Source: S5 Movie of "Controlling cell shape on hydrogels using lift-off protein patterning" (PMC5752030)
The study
The authors make micropatterns of extracellular matrix protein on polyacrylamide gels by photoresist lift-off patterning (LOP), compare them with patterns made by microcontact printing (μCP), and culture epithelial cells on both.

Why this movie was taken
It is the LOP half of a comparison of cell-edge behaviour on the two kinds of pattern. It shows an MDCK (dog kidney epithelial) cell, from a line expressing LifeAct-GFP, on a 25 kPa gel carrying square frame patterns of collagen I mixed with labelled gelatin. The greyscale image appears to be phase contrast, as in the matching figure; no fluorescent marker is evident. It is a single panel: the path along the cell edge has been computationally straightened into a long strip, with the cell edge at the bottom and the area outside the protein pattern above it, reaching 10 µm away from the pattern. Distorted regions at the pattern corners were cleared in the related kymograph analysis. Frames are 5 min apart, with printed time running from 0 to 90 min. Scale bar 10 µm.

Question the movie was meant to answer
What does the cell's edge do over time along the border of the protein pattern and in the zone just outside it?

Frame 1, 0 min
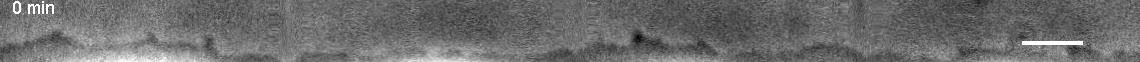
This MDCK epithelial cell is confined by what it can grip. In such cells, integrins bind collagen and gelatin and connect through focal adhesions to actin and myosin, so the cell pulls on the 25 kPa gel, while bare polyacrylamide offers almost no ligand. In a companion recording of this same cell, the thick body ends at a LifeAct-rich cable bowed about 2–4 µm inside the protein border along the sides. What this strip follows is therefore the thin lamellipodial skirt that the cell pushes past that cable and over the bare gel. Without new adhesions the skirt should fold back or be withdrawn by retrograde flow and myosin tension. Stray protein could let it anchor.

At the start the cell already holds the skirt out unevenly. Its leading edge runs about 2.5–4.5 µm out along most of one side. On a second stretch it lies about 2–3 µm out and carries a compact dark knob near 5 µm, probably a ruffle or thickened tip. A low lobe about 2.5 µm high stands before the last corner, and elsewhere the edge stays within about 2 µm. Beside the middle of the sides a bright phase halo could hide a thin edge, so quiet stretches there need not be empty. A single frame cannot tell whether the skirt is advancing, retracting or stably attached.

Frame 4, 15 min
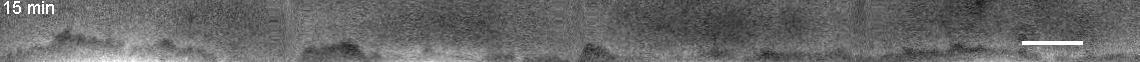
The cell keeps probing past its border, but over these 15 minutes none of its protrusions moves far out across the bare gel. Its two raised stretches now part ways. The one with the dark knob has mostly sunk back by 5 min and the knob is gone, supporting a short-lived ruffle over an attached extension. The other keeps its crest about 4–5 µm out, its margin going from peaked to smooth at 10 min and peaked again at 15 min, so the tip is remodelled while its base holds. Meanwhile, just past the first corner, the cell builds a small bump into a broader lobe about 3 µm high. It also lifts a peak of about 3–3.5 µm beside the middle corner, a real lobe in the unstraightened companion view, though its exact shape here is distorted.

Before the last corner a peak about 3.5 µm high stands at 5 min. At 10 min a compact dark body lies about 4 µm out near the same place, with no visible link to the cell, and by 15 min it is gone. It could be the tip of a ruffle on a very thin sheet, a shed fragment or a passing particle.

Local actin bursts countered by retrograde flow and myosin pull would probably explain this turnover. The persistent margin could have weak adhesions outside the pattern, or be repeatedly renewed; frames 5 min apart cannot separate these.

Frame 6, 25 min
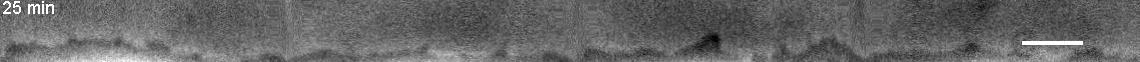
The cell withdraws from some places and pushes out at others, so its excursions past the border are mostly brief and local. By 20 min it has pulled the lobe beyond the first corner down to a low margin, and the peak beside the middle corner has flattened too, so neither seems to have gained lasting hold on the bare gel.

Between 20 and 25 min, the cell throws out a wedge that reaches about 5 µm from a low margin, a net advance of at least roughly 0.6 µm/min. Its compact, phase-dark tip suggests thickened cytoplasm, probably a lamellipodium folding up into a ruffle. In the companion recording of the same cell, LifeAct signal beyond the border rises there over the same 5 min, so the wedge is rich in actin. A broader lobe rises nearby to about 4 µm from a slightly raised margin, with a flank near a corner that may be distorted.

The long-lived margin remains mostly 3–4 µm out, nearly smooth at 20 min and scalloped again at 25 min. Its persistence favours weak anchorage or continual renewal, still unresolved.

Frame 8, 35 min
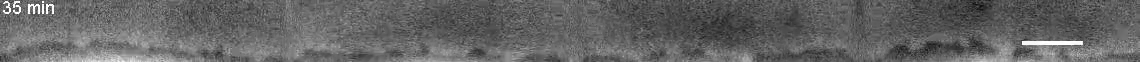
The cell keeps moving its protrusive activity around its perimeter, and most excursions fail within one or two frames. It takes back the phase-dark wedge quickly: by 30 min only a lower, broken dark patch remains and by 35 min the margin there is nearly flat, as expected of a ruffle folding back without adhesion. The nearby lobe subsides more gradually over the same 10 minutes.

Meanwhile, on another side, a nearly flat edge throws up a two-peaked protrusion about 3 µm high by 30 min, but only a low knob is left at 35 min. Beyond the last corner, by contrast, the cell raises a broad margin at 30 min and builds it to roughly 3 µm with a scalloped rim by 35 min, probably through several neighbouring sites of actin assembly.

The long-lived margin begins to give ground. Its middle stretch, steady near 3.8 µm up to 25 min, lies at about 3.0 µm at 30 min and only about 3.3 µm at 35 min. A slight lowering of this kind could come from renewal that no longer quite balances retrograde flow, though weak anchorage at its base remains possible.

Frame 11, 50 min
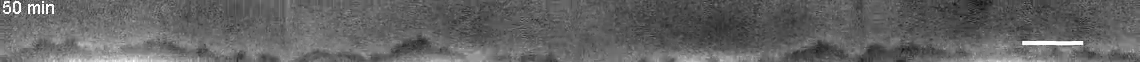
The cell goes on pushing outward in local bursts and gains no lasting ground. On the side after the first corner, it raises a peak about 3 µm high by 40 min and spreads it sideways into a broad lobe by 45 min. By 50 min, one half has withdrawn nearly to the border while the other is a compact, phase-dark mound about 4 µm out. This would fit a thin lamellipodium collapsing where it lacks adhesion and thickening into a ruffle beside it.

The scalloped margin beyond the last corner loses most of its height by 40 min. The cell briefly sends up a sharp peak there, about 4.5 µm out, at 45 min, then settles to a lower hump. A neighbouring lobe before that corner rises to 3–4 µm and persists, though straightening may distort its flank.

The long-lived margin keeps sinking in its middle stretch, to about 2.8 µm at 40–45 min and 2.5 µm at 50 min. At 50 min the cell raises a hump about 3.5 µm high on either side of that stretch, so protrusion is renewed at the flanks while the centre slowly withdraws.

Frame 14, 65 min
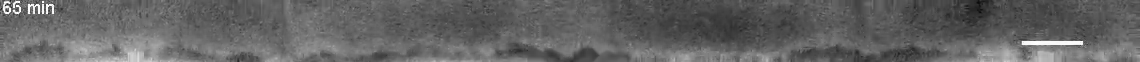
The cell now loses the long-lived margin as a continuous edge. Its middle stretch, already sinking, is only about 1.8 µm out by 55 min and 1.5 µm by 65 min, while the flanks still push: one hump reaches about 4 µm at 55 min, and a sharp, phase-dark peak about 4 µm out stands on the other side at 60 min and has collapsed by 65 min. A gap with no visible rim is left there, although the bright phase halo could hide a very thin edge. LifeAct beyond the border along the middle stretch has also fallen in the companion recording while the cell's overall signal holds steady, which supports real withdrawal of actin. Gradual loss fits renewal that fails to keep pace with retrograde flow and myosin pull better than release of one strong anchor, although the remnants could still have weak local hold.

Elsewhere the same cycle continues. Beyond the first corner, the cell shrinks the dark mound to a thin spike by 55 min and flattens it by 60 min, as expected of a collapsing ruffle, while its neighbouring lobe narrows to a peak and subsides. Past the last corner, a broad low margin gathers into a compact peak at 60 min, then sinks within 5 min. New lobes 2–3 µm high appear by 65 min around the middle corner, where straightening may distort their shape.

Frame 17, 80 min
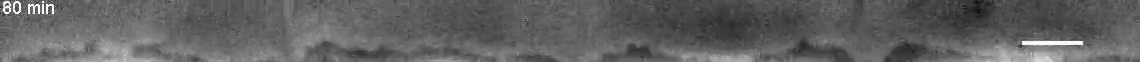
The cell still cycles between pushing out and pulling back, without holding new ground far from the pattern. On the side before the first corner, it flattens a lumpy margin by 70 min, then drives out a smooth, phase-dark wedge about 4 µm high by 75 min. By 80 min this has sunk to a low, ragged rim. Such a fast rise and loss fits a lamellipodial burst without durable adhesion, withdrawn by retrograde flow and myosin pull. Farther along the same side, the cell puts a low new margin, about 2 µm high, into a nearly empty stretch by 80 min.

Beyond the first corner, a low band grows a peak about 3 µm high at 75 min that is still raised, though blunter, at 80 min. Near the middle corner, the lobes sink by 70 min, and a compact knob, perhaps a ruffle, stands just beyond it at 80 min. Steep lobes now flank the last corner, though straightening may exaggerate their inner flanks.

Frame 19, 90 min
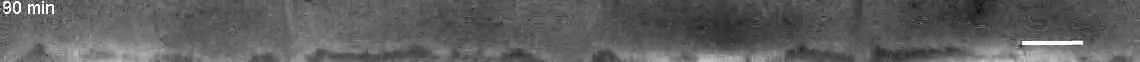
The cell ends the movie still pushing out short protrusions and taking most of them back, but with a lower skirt than it began with. It withdraws the compact knob beyond the middle corner completely by 85 min, a loss of about 3 µm within 5 min that supports a ruffle without durable adhesion. By 90 min a separate, lower lobe rises nearer that corner. Before the first corner, a new peak about 3 µm high appears at 85 min and sinks by 90 min, while another rises farther back along that side.

Beyond the first corner, the cell keeps a low band about 2 µm out but changes its rim from peaked to flatter, so weak hold or steady renewal remains possible there. The lobes flanking the last corner also lower, one spreading along the border.

Across 90 minutes no clearly attached cell material passes roughly 5 µm. The far reaches of the skirt, about 3–4 µm out in the first 25 min, are mostly about 2–2.5 µm out by now, with the greatest loss on the side of the old long-lived margin. The cell thus keeps its edge active without net spreading beyond the lift-off border, probably because actin-driven pushing rarely gains adhesion and myosin pull and retrograde flow reverse it. Why the skirt shrinks overall is not shown; fading protrusive drive or light stress are possible.

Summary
An MDCK cell grips collagen and gelatin through integrins and pulls on them with actomyosin. Outside the protein frame it can still push with polymerising actin, but without ligand it should struggle to anchor what it extends. This strip shows neither actin nor adhesions, but a companion recording of the same cell shows LifeAct. There a strong actin cable bounds the thick cell body about 2–4 µm inside the border along the sides. What reaches beyond the border is a thin lamellipodial skirt.

At 0 min the cell already has two raised margins. One, with a dark knob, mostly collapses by 5 min. The other keeps its middle stretch near 3.8 µm until 25 min, then sinks to about 2.5 µm by 50 min and 1.5 µm by 65 min, while its flanks still throw out brief humps. Elsewhere the cell makes short excursions: a phase-dark wedge rises to about 5 µm between 20 and 25 min and is nearly gone by 35 min, a dark mound at 50 min flattens by 60 min, and another wedge at 75 min has sunk by 80 min. By 90 min the skirt is lower overall. Probably, protrusions gain little adhesion, so retrograde flow and myosin pull reverse them.

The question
The edge stays dynamic but confined. The cell repeatedly sends protrusions 2–5 µm past the border and usually withdraws them within 5–15 min. There is no sustained outward advance and no clearly attached cell material in the outer half of the 10 µm zone; one dark body about 4 µm out at 10 min has no visible link to the cell. The frames at 20–35, 45–60 and 70–80 min show this cycle best; those at 0–65 min show the gradual loss of the longest-held margin.

The movie answers the question clearly for this cell's edge movement, but only partly for its cause. It cannot reveal adhesions, 5 min intervals miss faster cycles, corner shapes are unreliable, the phase halo can hide a thin edge beside the middle of each side, and the border itself is placed only to within about 1 µm. In the paired microcontact-printed clip the one cell's dark edge reaches less far, mostly under 2.5 µm, but one cell of each kind cannot establish a difference between methods.

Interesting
1. One margin stays out for nearly half an hour and then recedes slowly, while most protrusions fail quickly. The cell may have found sparse ligand or secreted its own matrix there, or kept renewing the protrusion. In the companion recording, labelled gelatin beyond the border is not clearly higher there than elsewhere, which weakens stray gelatin as the reason but leaves unlabelled collagen and secreted matrix open. The time course is fairly certain, the cause is not. Paxillin imaging with fibronectin staining and faster frames could separate these.

2. Protrusions reach a similar limit of about 3–5 µm, wherever they form. Endothelial cells likewise cross 4 µm non-adhesive gaps with broad lamellipodia but need filopodia for 8 µm ones, with membrane tension opposing unsupported actin (PMC7511357). Membrane tension or retrograde flow might set the reach here too. I am moderately sure of the limit for this one cell. Varying gel stiffness, inhibiting Arp2/3 or myosin II, and measuring LifeAct flow across many cells would test it.

3. Several protrusions become compact and phase-dark before disappearing, as at 25 and 50 min, and LifeAct rises at these two sites in the companion recording. This could be a lamellipodium lifting and folding into a ruffle. PDGF-stimulated fibroblasts on square islands often extend protrusions upward that fold back over the cell, probably because the surroundings are non-adhesive (PMC3237434). I am moderately sure of the sequence and less sure of the folding, because phase contrast gives no height. Rapid three-dimensional imaging of membrane and LifeAct-GFP would show whether tips leave the gel.

